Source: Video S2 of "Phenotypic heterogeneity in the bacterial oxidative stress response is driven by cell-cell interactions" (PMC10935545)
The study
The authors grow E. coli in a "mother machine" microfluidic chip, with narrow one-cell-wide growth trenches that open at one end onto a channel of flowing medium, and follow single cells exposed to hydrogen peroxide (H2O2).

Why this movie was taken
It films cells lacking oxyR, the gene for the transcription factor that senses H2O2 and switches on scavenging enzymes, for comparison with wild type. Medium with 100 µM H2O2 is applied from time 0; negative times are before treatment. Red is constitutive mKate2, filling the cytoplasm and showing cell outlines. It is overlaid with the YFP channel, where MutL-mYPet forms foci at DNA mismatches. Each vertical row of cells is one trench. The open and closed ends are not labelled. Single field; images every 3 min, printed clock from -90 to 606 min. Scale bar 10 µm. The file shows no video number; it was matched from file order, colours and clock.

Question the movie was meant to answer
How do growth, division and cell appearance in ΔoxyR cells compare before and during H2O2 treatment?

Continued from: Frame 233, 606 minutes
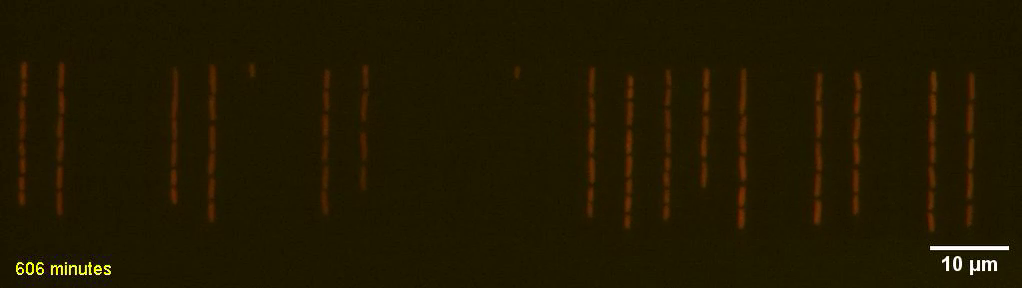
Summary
Each trench holds a small ΔoxyR lineage growing toward the channel. From -90 to -9 minutes, basal scavenging supported balanced growth: lineages doubled in about 50 minutes, septation kept cells short, and long chains shed outer cells, probably into the flow. Occasional MutL-mYPet foci were compatible with growth.

With H2O2 from time 0, growth slowed two- to threefold within minutes and fell below a tenth of baseline by 24–30 minutes. Divisions continued briefly, deeper cells slowed slightly less at first, and foci rose from one or two to about a dozen per frame, then faded by about 114 minutes. mKate2 rose by nearly half by 207 minutes while inert bodies dimmed, so fluorescent protein kept accumulating after growth stopped. Without OxyR induction, peroxide probably outpaced scavenging and disabled iron-dependent enzymes, although the movie does not show this chemistry.

Most lineages then stayed arrested to 606 minutes at every depth, retaining mKate2 and contracting by about 3% after 207. One row lost about one cell at 108–111 minutes. Another lost mouth-side cells at 129–135 and its innermost cell at 156–159, slid outward by 207, and was gone by 234. No lineage visibly recovered.

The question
ΔoxyR cells grow and divide regularly before treatment, slow within minutes of 100 µM H2O2 and nearly stop by about 30, with no recovery by 606. They remain rods, about a tenth shorter after the last divisions. They do not filament, and most keep mKate2.

The movie answers clearly for growth and division: the chains lengthen between -90 and -9 minutes, then keep the same order of gaps at 207, 405 and 606 while shortening slightly, apart from the collapsed lineage. It answers appearance only partly, because small shape changes are near the resolution limit. It cannot show whether arrested cells are viable, nor how wild type behaves, as neither washout nor wild type is included. In earlier work wild type recovers growth at this dose while ΔoxyR does not [PMC9827559].

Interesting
1. Arrest was neither instantaneous nor uniform. Septation and mKate2 accumulation outlasted elongation, and between 6 and 30 minutes inner cells elongated about 8% against 3% toward the mouth, with no such gradient before treatment. Later exposure or basal scavenging by outer cells could explain the gradient, and committed divisions the septation. Confidence is moderate, because the differences are small. A peroxide sensor and FtsZ imaged every minute would test both.

2. One lineage collapsed while its neighbours persisted, and its innermost cell emptied within three minutes while the cells ahead stayed bright. Individual cells may differ in envelope damage or scavenging. The loss is clear, but the cause is uncertain in a single trench. Propidium iodide and many more trenches would separate lysis from washout and reveal predictors.

3. MutL-mYPet foci rose to a peak at 18–30 minutes, then faded as growth stopped. Diffuse mYPet fell only about a tenth from 30 to 114 minutes, so loss of signal is unlikely to explain the fading. This fits mispairing at oxidised bases until replication stalls. Earlier work found a gradual, sustained mismatch rise in ΔoxyR, limited by rapid death, where wild type shows a burst of about 12 minutes [PMC9827559]. Confidence is moderate, since lasting foci are recounted in each frame. Tracking replisomes alongside MutL, and sequencing cells that recover after washout, would test it.

